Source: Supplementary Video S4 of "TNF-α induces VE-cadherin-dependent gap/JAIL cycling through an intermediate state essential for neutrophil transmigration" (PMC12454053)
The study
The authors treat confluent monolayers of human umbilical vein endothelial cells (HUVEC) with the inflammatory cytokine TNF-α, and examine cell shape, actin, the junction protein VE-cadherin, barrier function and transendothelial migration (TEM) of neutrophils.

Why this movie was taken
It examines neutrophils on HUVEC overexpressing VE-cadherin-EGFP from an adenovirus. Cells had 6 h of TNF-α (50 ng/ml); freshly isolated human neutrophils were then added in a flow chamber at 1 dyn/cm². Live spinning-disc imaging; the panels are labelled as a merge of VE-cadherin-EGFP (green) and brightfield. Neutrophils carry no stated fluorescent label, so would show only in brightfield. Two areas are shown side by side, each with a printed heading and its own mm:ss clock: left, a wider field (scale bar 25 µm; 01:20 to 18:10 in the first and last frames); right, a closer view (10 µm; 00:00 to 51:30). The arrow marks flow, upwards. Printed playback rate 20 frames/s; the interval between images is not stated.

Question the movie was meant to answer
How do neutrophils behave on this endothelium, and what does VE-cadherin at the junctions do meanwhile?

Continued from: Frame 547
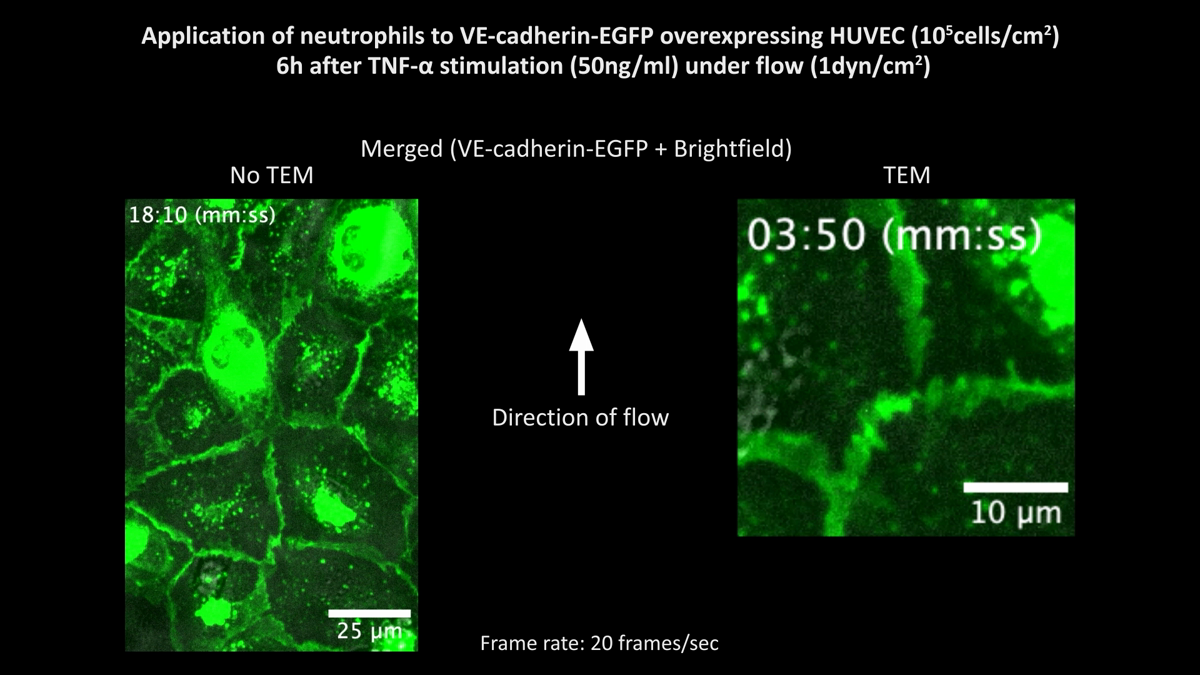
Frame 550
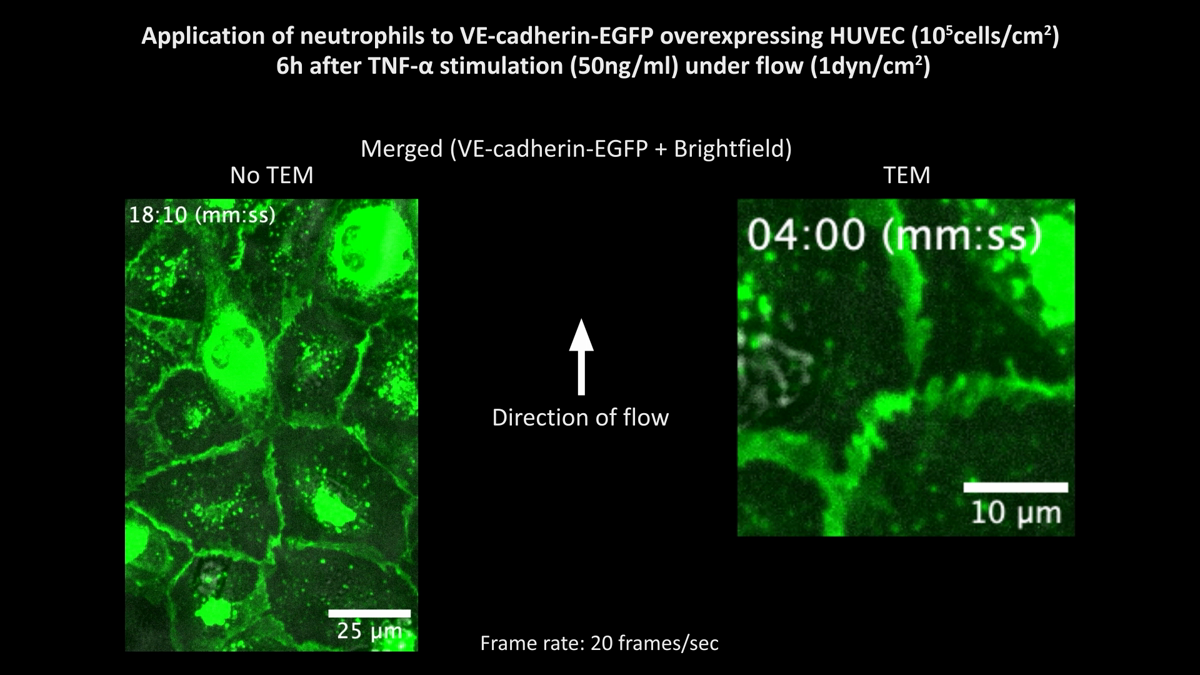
The neutrophil in the TEM view is now spreading over its new host cell, on the side facing the link between the two three-cell corners. In 10 s its leading side advances about 1 µm that way, while its rear draws back from the border it has just crossed, turning a slanted, patchy outline into a broader body with ridge-like contrast. This fits actin-driven protrusion at the front with contraction at the rear. The advance is across the flow rather than along it, so drag alone does not explain it. The stronger brightfield contrast could reflect membrane ruffling or a small change of focus, and does not reveal whether the cell lies above or below the endothelium.

VE-cadherin has not visibly responded: the arch, the main teeth on the link and the sparse upper corner keep their positions. The neutrophil's edge is still several micrometres from the link and roughly 9 µm from the upper corner, so this remains crawling, with no passage visible.

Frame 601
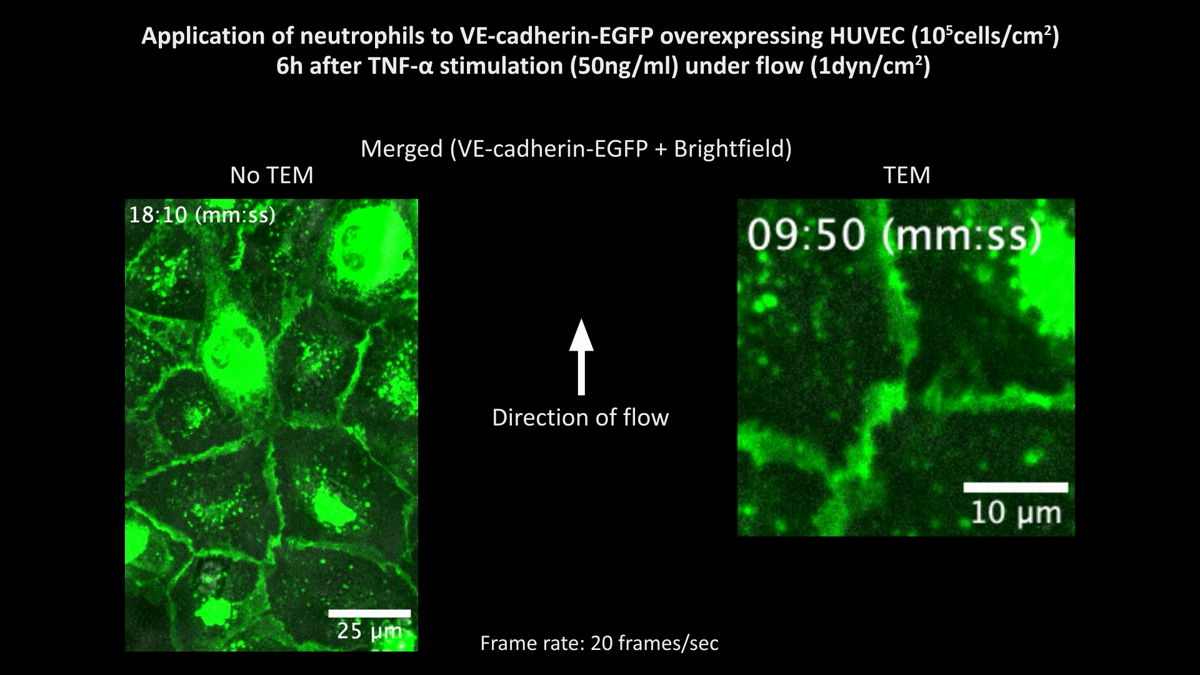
The neutrophil has crawled away over the surface, and the three-cell corners keep remodelling without it. From 04:10 to 05:30 it crosses the upper-left cell, passes a few micrometres from the upper corner without entering it, and follows the upper border downstream until it leaves the view by about 06:20, as the arrowed cell does in the wider field. It therefore did not cross here, and VE-cadherin along its path stays joined. Two faint round neutrophils pass over the right-hand border at 06:30 and are gone 10 s later.

At the upper corner, closed while the neutrophil went by, the right-hand border has straightened, and its VE-cadherin now ends 1.5–2 µm short of the link. This space is narrow at 08:00, clear by 08:40 and still present at 09:50. Because the loss is local while nearby bands stay bright, tension or local endocytosis is more likely than a focus shift. It is not proof of an open pore, since other adhesion molecules could hold the membranes together.

Faint VE-cadherin streaks above that border and a patch beside the lower corner suggest newly formed cell overlaps. The arch regained teeth by 08:30, so its smoothing was temporary. No TEM is visible.

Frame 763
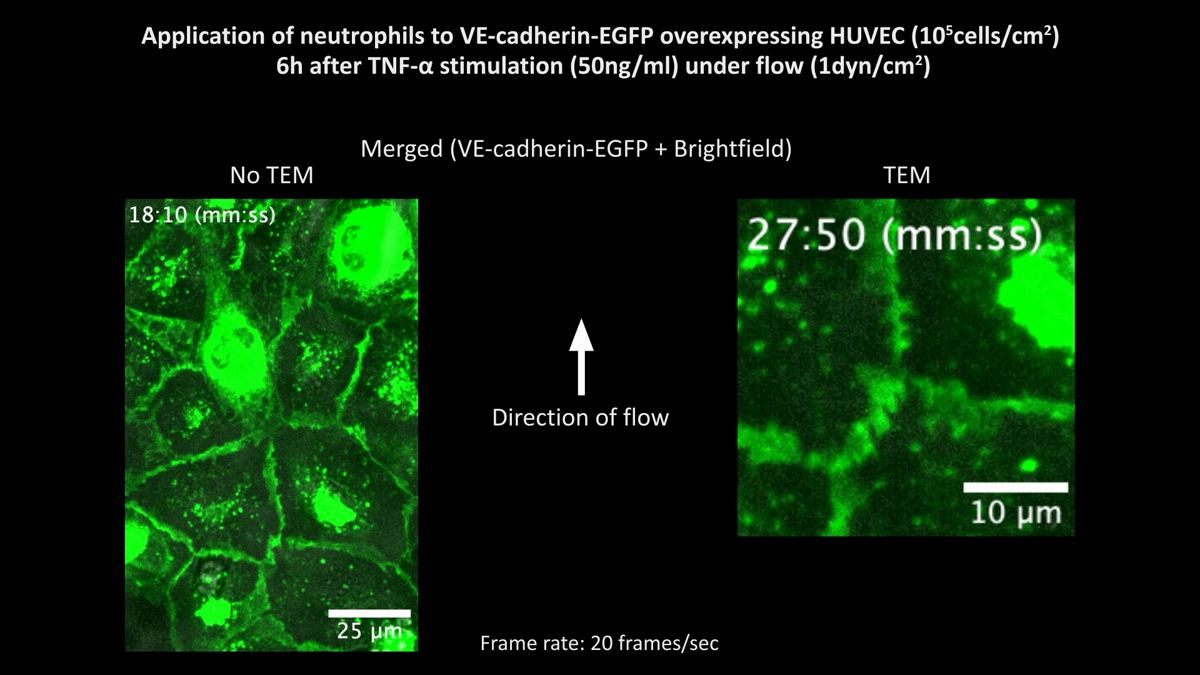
The endothelial cells open and close VE-cadherin at the upper three-cell corner repeatedly, with no neutrophil lodged there. The space seen at 09:50 nearly closes at about 14:00, reopens by 15:30, widens to roughly 2.5 µm at 22:50 and is mostly filled by 26:10, leaving only a narrow, weak stretch beside the link. A round neutrophil lies directly over the open corner at 22:50 and is gone by 23:10 without spreading or enlarging it, so it was probably rolling past, and an opening alone did not bring passage. The changes look like reversible remodelling by the endothelium itself.

The repair is probably made by membrane overlap: the right-hand border, a thin line before, now broadens near the corner into a lacy VE-cadherin patch. Such plaques form elsewhere when lamellipodia slide over a neighbour and new bonds assemble. The link between the corners has become a comb of oblique teeth, and the border above it has thinned and gained teeth on one side, suggesting a shifted pattern of actin pulling. At the lower corner, the earlier patch has shrunk.

Faint brightfield texture beside the lower corner at 26:40 may be a neutrophil passing briefly, but it is gone by 26:50 and no new gap follows. No TEM is visible.

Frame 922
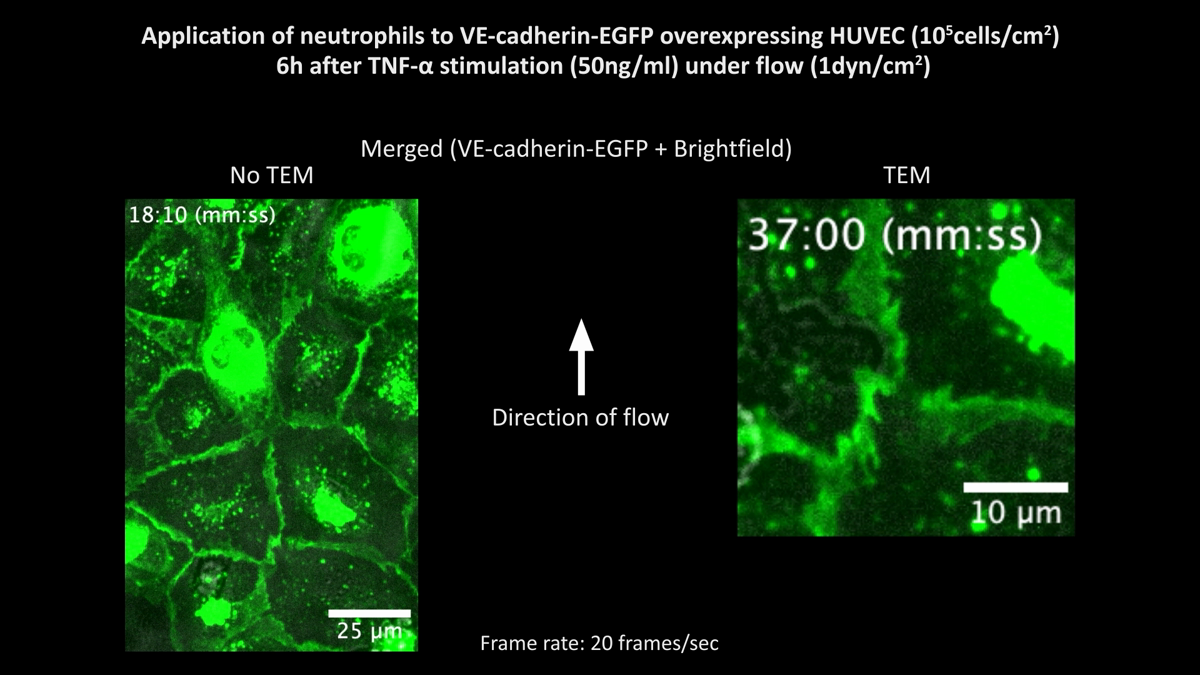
A neutrophil has now crossed the endothelium through the upper three-cell corner. VE-cadherin there had parted by about 2 µm by 29:30–29:50, just where the authors' arrow points at 30:10, before any neutrophil reached it. A round neutrophil seen at the lower corner from 29:20 crawls about 8 µm along the link in some 3 min and covers the gap by 33:30–33:40. At 34:00 a thin, low-contrast outline spreads from it while its round body shrinks to 4–5 µm, seated in a sharp-edged opening in VE-cadherin about 5–6 µm across. The outline extends under the upper-left cell as the body dwindles, and by 35:20 the body is gone: passage took about 100 s. The neutrophil probably pushed the ready-made gap wider as it squeezed through.

The pore then contracts. By 35:30 the link and upper border rejoin, but the right-hand border still ends about 3 µm short of the link. Until 37:00 the flattened neutrophil keeps its rear against the upper border, which bows around it. In other work, neutrophils beneath HUVEC are likewise more deformed than apical ones (PMC8167051), and TNF-α-driven junction gaps favour passage (PMC12053001).

A rounder neutrophil stays apical at the left-hand border, and brief visitors at 34:20 and 36:10 do not cross.

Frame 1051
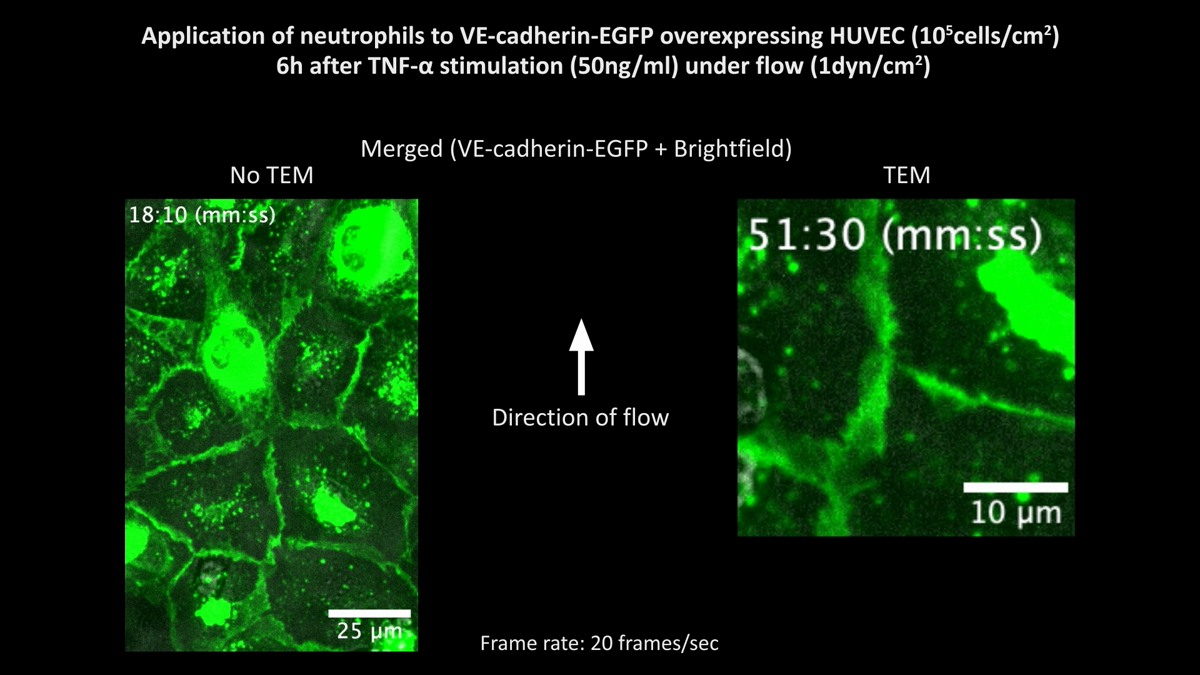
The endothelial cells have nearly resealed the corner that the neutrophil crossed. VE-cadherin beside the link closes from about 3 µm at 37:00 to less than 2 µm by 40:20, loosens slightly around 43:00–45:30 and narrows to about 1 µm by 50:00, so resealing takes far longer than the crossing. The transmigrated neutrophil moves on beneath the upper-left cell: its rear lets go of the upper border at about 37:30, draws back some 7 µm by 39:40, roughly 0.05 µm/s, and its outline leaves the view by about 42:00. It moves across the flow, as expected for a cell sheltered under the endothelium. The bowed border straightens once the rear has gone, which suggests that the neutrophil was holding it out.

The link has exchanged its coarse oblique teeth for a broad, finely serrated VE-cadherin band, while the right-hand border has thinned and lost its flap. Probably cell overlap grew along one junction as it retracted from the other.

Two neutrophils at the left margin stay put, consistent with firm adhesion. Others pass over within tens of seconds, such as one over the right-hand border at 51:00 that is gone by 51:20, leaving VE-cadherin intact; they were probably rolling or briefly caught. Extra VE-cadherin thus leaves these junctions mobile and passable, but one crossing cannot show its effect on how often TEM occurs.

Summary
TNF-α-inflamed endothelium captures passing neutrophils while VE-cadherin, linked to actin, holds its cells together. Both views show the same junctions: the TEM view is an enlargement whose clock runs 70 s behind. Neutrophils rolled, arrested or crawled from about 03:00 (No TEM clock). The arrowed cell crawled over an intact border at 04:30–04:40 (TEM 03:20–03:50), passed a few micrometres from the upper three-cell corner while it was closed, and followed borders for about 100 µm before leaving the field at about 17:00 without crossing.

The endothelial cells meanwhile kept rebuilding that corner. VE-cadherin parted by 1.5–2 µm at 08:40–09:50, nearly closed at 14:00, parted by about 2.5 µm at 22:50, refilled by 26:10 and parted again by 29:50 (TEM clock). A neutrophil then crawled along the link to this gap and crossed at 33:40–35:20, through an opening about 5–6 µm across. It moved away flattened beneath the upper-left cell, and VE-cadherin closed to about 1 µm by 50:00.

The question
Answered for two neutrophils. One crawled over VE-cadherin junctions without opening them and never crossed. The other crossed within about 100 s at a three-cell corner where VE-cadherin had already parted, and the gap widened around it and then slowly resealed (29:50, 34:00–35:20, 51:30). The shrinking round body, the thin outline spreading from the pore and its later movement away make passage clear, although brightfield does not measure depth.

This movie has no control endothelium. In the authors' companion movie (Video S3), titled as showing reduced neutrophil TEM, seven sites are circled on control cells and two on VE-cadherin-EGFP cells after 13 min. A crossing here is therefore probably one of the rarer successes; why fewer occur cannot be read from this movie.

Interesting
The neutrophil used a gap that was open before it arrived, whereas the arrowed one passed the same corner when it was closed. Spontaneous junction fluctuations might set when passage is possible. The order of events is clear; the rule rests on two cells, and a third over the open gap at 22:50 did not cross. Score gap state at each neutrophil visit, in control and overexpressing cells.

Widening was fast and resealing slow: the pore formed within about 20 s, yet some of the gap remained more than 15 min later. Actin-driven lamellipodia close such pores in other work (PMC12053001), and may do so here. The timing is clear, the mechanism a guess. Image actin with VE-cadherin, and inhibit Arp2/3 after passage.

One junction broadened as its neighbour thinned (37:00–51:30). Cells may shift overlap and tension between borders after a crossing. The shape change is clear, its link to the crossing uncertain. Compare corners with and without a crossing, adding a membrane label and a permeability tracer.

